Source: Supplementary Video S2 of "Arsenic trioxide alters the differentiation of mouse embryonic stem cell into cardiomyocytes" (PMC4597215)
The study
The authors differentiate R1 mouse embryonic stem cells into cardiomyocytes through embryoid bodies (hanging drops), with arsenic trioxide (ATO; 0.1, 0.5 or 1.0 µM) or only the NaOH vehicle (control) in the medium throughout the 15 days. They examine gene expression, sarcomeric proteins, connexin 43 and contractile function.

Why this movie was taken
It belongs to a set of four videos of cardiomyocyte syncytia, used to compare contractile activity between conditions. Embryoid bodies were plated on gelatin-coated glass-bottom dishes, cultured to day 15 and filmed in a Nikon BioStation IM at 37 °C and 5% CO2. The caption gives no condition; from the order of the four videos (control, then rising dose) this is probably 0.1 µM ATO, but that is not certain. It is a single greyscale field with no fluorescent marker described and no label, clock or scale bar in the frames shown. Frame interval and pixel size are not stated; many of the file's frames are duplicates.

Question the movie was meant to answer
Does the syncytium show contractile movement in this condition, and if so, how often, how strongly and over how much of the cell mass?

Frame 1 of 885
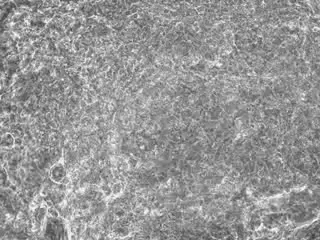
The cell mass is an embryoid body outgrowth at day 15, spread on gelatin, in which mouse embryonic stem cells have been pushed toward cardiomyocytes, though other lineages usually arise alongside them. In such cultures, immature cardiomyocytes generally fire spontaneously: membrane currents and calcium cycling from the sarcoplasmic reticulum set the pace, calcium frees actin for myosin in the sarcomeres, and connexin 43 gap junctions pass the depolarization to neighbours so that a patch shortens as one. Arsenic trioxide during differentiation could weaken any step, by yielding fewer cardiomyocytes, poorer sarcomeres, weaker coupling or altered calcium handling; the beat reads out their combined result.

Here the cells form a dense, probably multilayered sheet whose individual borders can hardly be traced in unlabelled contrast. Toward one margin the packing loosens, and rounded, sharply rimmed cells or vesicles sit among strand-like borders; one round body tapers into a thin process. Its identity is unknown, but such discrete bodies will serve as natural markers of tissue displacement. Elongated edges at the opposite lower margin may be stretched cells or matrix. Sarcomeres are not resolved, and a single frame cannot show whether the tissue is resting, contracting or quiescent, so contractility remains open.

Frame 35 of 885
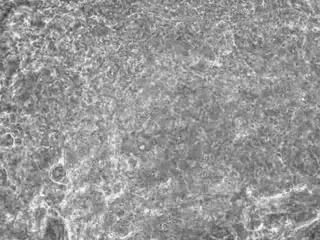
The tissue contracts twice in this interval and relaxes fully each time. At frame 7 and again at frame 33 the dark gap at the loose lower margin is drawn toward the interior of the sheet, by about 2% and 1.5% of the field width, and the tapered round body follows by roughly 60-70% of that distance. The strand-like borders between them and the centre move too. The markers are nearly back two frames after each peak, at 9 and 35. This rapid, reversible excursion fits a shared calcium transient and sarcomere shortening followed by elastic recoil; crawling cells would not return so precisely.

The markers need not be cardiomyocytes: contracting neighbours could simply pull them. Their shared movement suggests mechanical linkage, perhaps with electrical coupling through gap junctions, which the movie cannot show directly. The smeared texture around each twitch is compression and does not measure contractile extent. Two beats 26 frames apart do not yet give a rhythm, because a twitch this brief could fall between two exposures unseen.

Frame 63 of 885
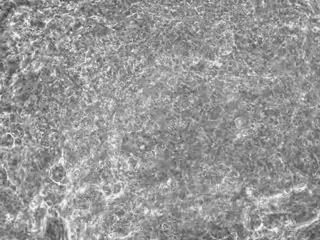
The tissue contracts a third time at frame 45, 12 frames after the beat at 33, and is back at rest by 47. The dark gap and the small rounded cells beside it are drawn toward the interior, but only about half as far as at frame 33, while the tapered round body moves almost as far as the gap and the bright edge at the opposite lower margin is displaced nearly as much as before. This mixture probably means that the twitch was caught on its way up or down, with different parts of the sheet at different stages. A much fainter inward shift at frame 57 may be the rim of another beat.

Beats 12 frames apart, preceded by a gap of 26, fit a pacemaker firing about every 12 to 13 frames, with one brief twitch lost between exposures. Spontaneous pacemaking would produce this: immature cardiomyocytes slowly depolarize, then release calcium and shorten together. The small bright body nearer the centre moves least, but passive stretch and tethering prevent the size of a displacement from marking which cells generate force.

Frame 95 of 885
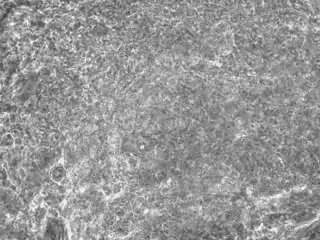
The tissue contracts at frame 67 and again at frame 91, and is relaxed by 69 and by 95. At 91 the dark gap, the small rounded cells beside it and the tapered body are pulled inward as far as at the strongest earlier beat, so the patch shows no loss of strength. The identical picture at 93 is a repeated frame and not a sustained contraction.

The intervals of 22 frames from the beat at 45 and of 24 between these two are each close to two cycles of about 12. A faint shift at 57 fits the first intermediate beat, but nothing is displaced near 79 to 81 where the second would fall. With twitches that rise and recover in fewer than four frames, an intermediate beat could pass between exposures; a true dropped beat is the alternative. Between twitches the markers return to the same places, as expected if cytosolic calcium is low and few cross-bridges are attached while the membrane drifts back toward threshold. Neither the rhythm nor the gaps can be attributed to arsenic.

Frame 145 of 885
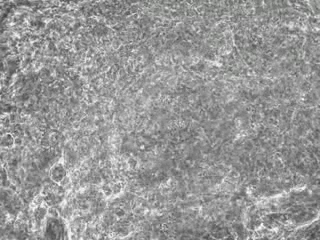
The tissue keeps beating. At frames 131 and 143 the dark gap is drawn strongly inward, by about 1.5% of the field width, with the tapered body following; both twitches are over two frames later, and the sheet is at rest at 145. At 105 and 117 the same structures make only slight inward shifts.

Counted from the beat at 91, these moments fall at intervals of 14, 12, 14 and 12 frames, so even the slight shifts sit where a pacemaker of about 12 to 13 frames should fire. The simplest reading is that every cycle produces a twitch and that the exposure sometimes catches its peak and sometimes only its first or last moments. Alternating strong and weak beats could look similar.

Alongside the fast twitches, the tapered body changes shape slowly: its lower rim, a smooth crescent at the start of the movie, now comes to a point. Unlike the beats this does not reverse, so it may be the cell or vesicle reshaping or being drawn out by its neighbours.

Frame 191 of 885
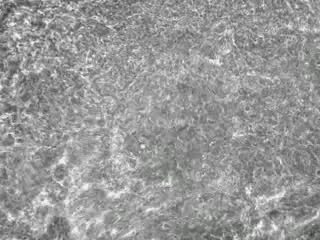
The tissue contracts at frames 155, 167 and 177 and is contracting strongly at 191, so the beats now follow one another at 12, 12, 10 and 14 frames without a missed cycle. The visible excursions of the dark gap shrink from one beat to the next, from about 0.4% to 0.2% of the field width, and then jump to about 1.4% at 191. Weakening followed by complete recovery in a single beat is unlikely; a slow drift of the exposure through successive twitches explains it better.

The bright edge at the opposite lower margin supports this. In the three small excursions it moves about half as far as the gap, whereas at 191 it moves less than a third as far, so the two margins are not in step and the small excursions probably show a different stage of the twitch. At 191 the tapered body follows the gap by a smaller distance and the small bright body nearer the centre moves least. A steady pacemaker driving one coupled patch fits these beats. Relaxation from 191 has not yet been seen.

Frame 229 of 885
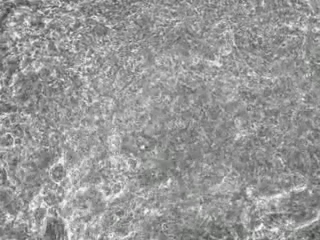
The contractile patch has relaxed by frame 193 and then beats three more times, at 201, 215 and 227. The dark gap is drawn inward by about 1.6% of the field width at 201 and 215 and by about 0.5% at 227, and the markers are back within two to four frames each time. Such prompt recovery probably reflects calcium being cleared into the sarcoplasmic reticulum and out of the cell, releasing cross-bridges while stretched attachments recoil.

The intervals of 10, 14 and 12 frames keep to the cycle of about 12, and no beat is missing. The edge at the opposite lower margin moves with the patch at 201 and 227 but clearly less at 215, although the gap is as strongly displaced there as at 201. The opposite margin therefore takes part, but not at exactly the same moment, as a short conduction or mechanical delay across the sheet would produce. The tissue is at rest again at 229.

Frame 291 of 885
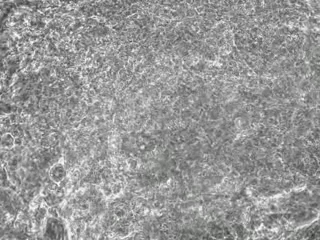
The contractile patch continues to twitch, but only small excursions are caught. The dark gap and the tapered body shift inward at frames 237 and 277, by about 0.3-0.4% of the field width, and more faintly at 265 and 289; around 251, where a beat would be expected, nothing is clearly displaced. Between these moments, and at frame 291, the markers hold their resting positions.

The visible shifts still fall on the 12-frame cycle: 237 to 265 is a little over two cycles, followed by intervals of 12 and 12. A pacemaker that keeps firing while the exposures miss the peak of each twitch fits this better than a long pause. A real period of weaker contraction is less likely, but small excursions alone cannot exclude it. The fact that the bright edge at the opposite lower margin moves about half as far as the gap at 237 and 277, as in the earlier partial views, favours incomplete sampling of ordinary twitches. There is no sign of contracture or creep.

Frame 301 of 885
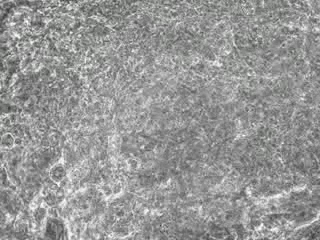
The patch contracts at full size and relaxes almost at once. The tissue is at rest at frame 297. By 299 the dark gap is drawn inward by about 2% of the field width, the tapered body follows by a little over half as far, and the small bright body nearer the centre moves about a fifth as far; by 301 the markers are back. A whole visible twitch thus fits within four frames, fitting a short calcium transient, rapid cross-bridge release and recoil.

The bright edge at the opposite lower margin is also pulled toward the interior at 299 and restored at 301. Pull from both sides suggests that the force arises between them and spans much of the lower sheet, though smearing limits this.

This beat comes 10 frames after the slight shift at 289 and is as large as the largest earlier ones. The small excursions before it therefore did not mark a failing patch; they were more probably ordinary twitches caught off their peak by a pacemaker firing about every 12 frames.

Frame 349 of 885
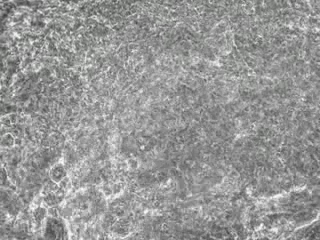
The contractile patch makes slight twitch-like shifts at frames 311 and 337 and a full contraction at 347, from which it has recovered by 349. At 347 the dark gap is drawn inward by about 2% of the field width, the tapered body follows and the bright edge at the opposite margin is also pulled toward the interior, matching the beat at 299 in size and pattern. Largely the same coupled cardiomyocytes therefore probably shorten each time.

The full beats at 299 and 347 lie 48 frames apart, four cycles of 12. The shift at 311 falls on the first of these, that at 337 close to the third, and nothing is visible near the second, around 323. Unseen twitches between exposures explain this most simply, although a dropped beat near 323 is possible. The unchanged resting positions at 349 show no residual shortening, as expected if calcium has been cleared and few cross-bridges remain attached.

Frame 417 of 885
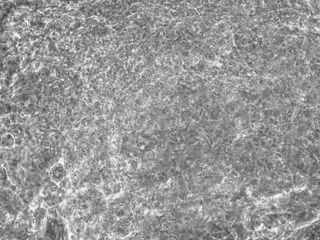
The contractile patch goes on beating, although no exposure in this interval catches a large contraction. The dark gap and the tapered body make slight inward shifts at frames 359, 371, 385 and 397, by only 0.15-0.25% of the field width, with a fainter one at 409, and return to rest between them. The intervals of 12, 12, 14, 12 and 12 frames from the beat at 347 keep the rhythm without a missing cycle.

Evenly spaced but tiny excursions are what a steady pacemaker would give if each exposure fell near the start or end of a twitch that lasts fewer than four frames. The bright edge at the opposite margin moves about half as far as the gap in the four larger shifts, as in earlier partial views, which supports this. Genuinely weak beats would be the alternative. The resting places are stable, so the tissue carries no lasting shortening, and nothing here can be tied to arsenic.

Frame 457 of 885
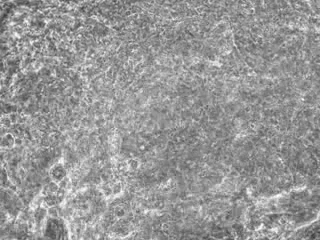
The contractile patch beats four times, at frames 421, 433, 445 and 455, and is at rest at 457. The beats at 433 and 455 are full size, with the dark gap drawn inward by nearly 2% of the field width; that at 421 is half as large and that at 445 slight. The intervals of 12, 12 and 10 frames keep the established rhythm, and the size at 455 shows no fading.

Two twitches are caught in successive exposures, so their course can be followed. At 421 the dark gap is already well displaced while the bright edge at the opposite lower margin has hardly moved; by 423 the gap has returned about half-way and the edge has now moved toward the interior. After the peak at 433 the gap at 435 is again nearly back while the edge is still partly displaced. The margin with the gap therefore leads and the opposite one lags by a fraction of a twitch. Excitation spreading across the sheet through gap junctions could cause this; slower mechanical transmission or relaxation on that side could too.

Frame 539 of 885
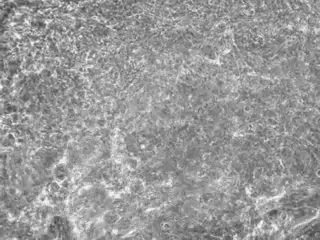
The contractile patch beats seven times in this interval, at frames 469, 481, 493, 503, 515, 527 and 539, with 10 to 14 frames between beats and no cycle missing. Most are caught as partial excursions, with the dark gap drawn inward by about 0.5% of the field width, and that at 493 is only a trace; at 539 the exposure catches a full contraction of nearly 2%. In the partial views the bright edge at the opposite lower margin is already, or still, displaced by more than half of its full movement, so they probably show ordinary twitches away from the peak and not weak ones.

At 539 the tapered body follows the gap, the small bright body nearer the centre moves least, and the opposite edge is drawn inward; a small round body appears at that side of the field, perhaps pulled into view. Two margins moving toward each other support force generation between them by many cardiomyocytes activated together, probably through gap junctions. Relaxation from this beat has not yet been seen.

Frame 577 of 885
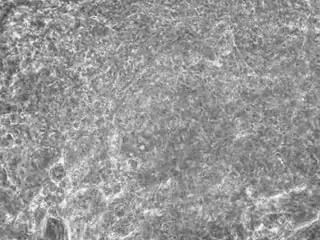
The contractile patch relaxes by frame 541 and then contracts at full size three more times, at 549, 559 and 575, each time returning to rest within two to four frames. The dark gap is drawn inward by 1.6-1.8% of the field width in every one, so the force-bearing pattern repeats without fading. The bright edge at the opposite lower margin is strongly displaced at 559 but less than half as much at 549 and 575, again out of step with the gap.

The intervals are 10, 10 and 16 frames, which sum to three cycles of 12. The second beat thus appears early and the third late, either from slight variability of the pacemaker or from uneven timing of the recorded frames; the movie cannot separate these.

A slower change accompanies the beats. The paired rounded cells beside the gap have lost the sharp shared borders they showed up to about frame 497, while the tapered body just above stays distinct. Repositioning or rounding of these cells is likely, though a small focus shift or compression could contribute.

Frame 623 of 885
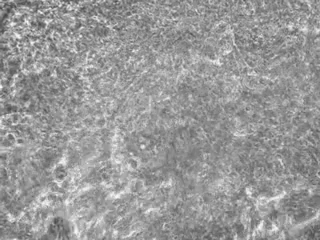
The contractile patch beats at frames 589, 601 and 613 as small excursions and is strongly contracted at 623. The intervals of 14, 12, 12 and 10 frames from the beat at 575 keep the 12-frame rhythm. The visible shift of the dark gap falls from about 0.6% to 0.2% of the field width before rising to 1.5%, the same drift through the twitch seen earlier, so I do not read it as weakening and sudden recovery.

At 623 the gap is well displaced and the tapered body follows about half as far, but the bright edge at the opposite lower margin has barely moved; its far end looks lost mainly because the texture is smeared there. In the three small excursions the reverse holds, with the edge moving half as far as the gap or more. The margin with the gap probably leads each contraction, so 623 shows an early stage. The small bright body nearer the centre and the landmarks of the upper sheet move much less than the gap, although stiff or firmly attached tissue could hide force there. Relaxation has not been seen.

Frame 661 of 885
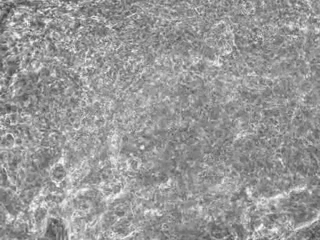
The contractile patch has relaxed by frame 625, beats again at 651, and is essentially at rest at 661. At 651 the dark gap is drawn inward by about 0.7% of the field width and the bright edge at the opposite lower margin moves with it, a combination that earlier marked a late stage of the twitch. The recovery from 623 takes no more than two frames, so calcium removal and cross-bridge detachment probably remain rapid, with no visible contracture.

The interval from 623 to 651 is 28 frames, a little over two cycles of 12, and no displacement is seen near 637 where the intermediate beat would fall. One twitch falling between exposures, or one dropped beat, would both explain this. The tapered body regains its rounded outline after 623, which suggests that its neighbours had squeezed or tilted it, although smearing during the twitch may exaggerate this.

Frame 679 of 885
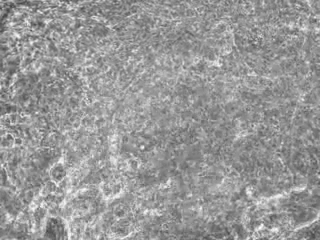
The contractile patch beats twice, at frames 663 and 677, and is at rest at 665 and 679. These follow the beat at 651 by 12 and 14 frames, so the tissue keeps its cycle of about 12. Each rise and recovery fits within four frames, and calcium removal and cross-bridge release show no obvious slowing.

The two beats expose different stages of the same event. The dark gap is drawn inward by about 1% of the field width in both, and the tapered body follows. At 663 the bright edge at the opposite lower margin is also clearly displaced, whereas at 677 it has scarcely moved. The margin with the gap is therefore engaged before the opposite one, and 677 probably catches the contraction while it is still spreading. A conduction delay between coupled cardiomyocytes is one explanation; the time needed for pull to travel through compliant tissue is another. The small bright body nearer the centre moves least.

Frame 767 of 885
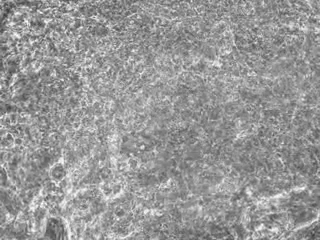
The contractile patch keeps beating, mostly caught as partial twitches. The dark gap is drawn inward at frames 689, 713, 725, 749 and 761, by between 0.2% and 1% of the field width, with a trace at 699; the markers are at rest again at 767. The intervals follow the 12-frame rhythm, except that no displacement is visible near 737, where one twitch fell between exposures or was dropped.

The beat at 749 is the largest here, and at that moment the gap and tapered body are displaced while the bright edge at the opposite lower margin is still in its resting place. At 689, 713, 725 and 761 the edge is displaced by more than half as much as the gap. This again fits the gap side leading and the opposite side following. Between beats all markers return to the same places, so the attachments that stretch with each twitch still recoil fully and there is no contracture.

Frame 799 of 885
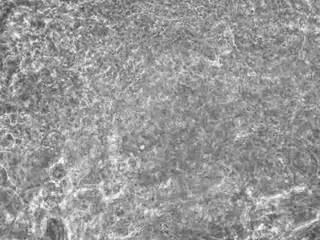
The contractile patch contracts three times at large amplitude, at frames 771, 781 and 797, and is at rest at 799. The dark gap is drawn inward by 1.5-1.8% of the field width each time, with the tapered body following about half as far, so contraction late in the movie is as strong as at the start. The intervals of 10, 10 and 16 frames from the beat at 761 add up to three cycles of 12.

The twitch at 781 can be followed in successive exposures. At 781 the gap is near full displacement while the bright edge at the opposite lower margin has barely moved; at 783 the gap has returned most of the way and the edge is now displaced; by 785 both are at rest. The small shift at 783 is therefore the relaxing tail of a full twitch. It also shows directly that the opposite margin moves later, as a spreading excitation or a mechanical delay across the sheet would produce.

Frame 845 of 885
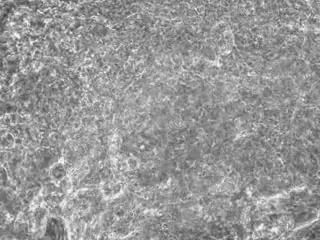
The contractile patch beats at frames 809, 821, 831 and 841 and is back at rest at 845. The first two are slight inward shifts of the dark gap; at 831 and 841 the gap is drawn in by about 1% of the field width, the tapered body follows and the bright edge at the opposite lower margin moves with them. The same picture is repeated at 843, so the contraction is not prolonged.

The intervals of 12, 12, 10 and 10 frames from the beat at 797 keep the rhythm of about 12 with no missed cycle. The sheet returns to the same relaxed length after each beat, as expected if few cross-bridges stay attached between twitches. The difference between slight and larger excursions again most simply reflects the moment at which each brief twitch was caught. Nothing in this interval suggests arrested pacing or failing contraction.

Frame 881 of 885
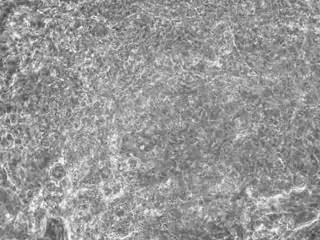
The contractile patch makes a small twitch at frame 853 and a full contraction at 879, and is at rest at 881. At 879 the dark gap is drawn inward by about 2% of the field width and the tapered body follows, as far as in the very first beats. The interval of 26 frames is about two cycles; no displacement is seen near 867, so one twitch fell between exposures or was dropped.

Overall, this tissue contracts steadily. Displacements mark about 65 of the 73 cycles expected at one beat per 12 frames or so, some 50 of them clear and the rest slight. Each twitch is brief, fully reversible and strongest across the lower sheet beside the gap, and the largest excursions do not fade. That implies working calcium cycling and sarcomeres, probably with electrical coupling. The steady rhythm argues for one dominant pacemaker region. Beats per second and force remain unmeasured, and this movie alone cannot assign anything to arsenic.

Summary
The tissue is a day 15 embryoid body outgrowth containing spontaneously contracting cells, presumably cardiomyocytes. In other work, such cells depolarize on their own, release calcium, shorten their sarcomeres and recruit neighbours through gap junctions; in mouse ES-derived cells the rhythm depends on L-type calcium channels and sodium-calcium exchange and is modulated by calcium release from the sarcoplasmic reticulum (PMC6042741). Here only the resulting movement is visible. The sheet twitches about once every 12 frames from start to end. At full contraction (7, 91, 299, 347, 455, 539, 797, 879) the dark gap at the lower margin is drawn inward by about 2% of the field width, the tapered round body follows by a little over half as far, the bright edge at the opposite lower margin moves toward the interior, and the small body nearer the centre moves least. Each twitch fits within about four frames. Relaxation probably reflects calcium removal, cross-bridge detachment and elastic recoil. Most landmarks return to the same places, so I see no contracture or migration, but the tapered body and the rounded cells beside the gap slowly change shape.

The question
The movie clearly shows contractile movement. Its frequency in file frames is steady: displacements mark about 65 of 73 cycles of 12.1 frames, with typical spacings of 10 to 14. Missing cycles (for example near 81, 251, 323, 637, 737) are probably twitches that fell between exposures, but dropped beats are possible. Without a frame interval no beats per second follow, and sparse exposure could in principle disguise a faster true rhythm. Strength is only relative: the largest displacements are the same in the first, middle and last thirds, so there is no fading, but force is unmeasured. About three quarters of the field shifts perceptibly at peak, most beside the gap and roughly a fifth as much in the upper sheet; tethering may hide active cells or move passive ones. The first video of the set, probably the control, also beats steadily, about every 14 frames and with at least comparable displacement. One field per condition, uncertain labels and an unknown time base allow no conclusion about arsenic.

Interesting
First, the two lower margins move out of step. At 421, 677, 749 and 781 the gap is displaced while the opposite edge has hardly moved; two frames later, at 423 and 783, the gap is returning and the edge is displaced. I am confident of the order, less of the cause: excitation may spread from the gap side, or pull and relaxation may simply be slower on the other side. Fast calcium or voltage imaging, with and without a gap junction blocker, would separate these.

Second, visible beat size varies smoothly, with long runs of small excursions (355-410, 465-530) between full ones, while the rhythm hardly changes. Brief twitches sampled at a slowly drifting moment explain this best, since small excursions also show the late-stage pattern, but true alternation of strength is not excluded. Recording at a much higher, known frame rate would decide.

Third, the tapered round body moves with each clear beat and its lower rim changes from a smooth crescent at the start to a point with a short foot by the end, while the paired cells beside the gap lose their borders after about 497. Repeated pulling may reshape non-muscle cells, though focus or compression could contribute. Lineage staining, and blebbistatin to stop motion without necessarily stopping calcium transients, would test this.

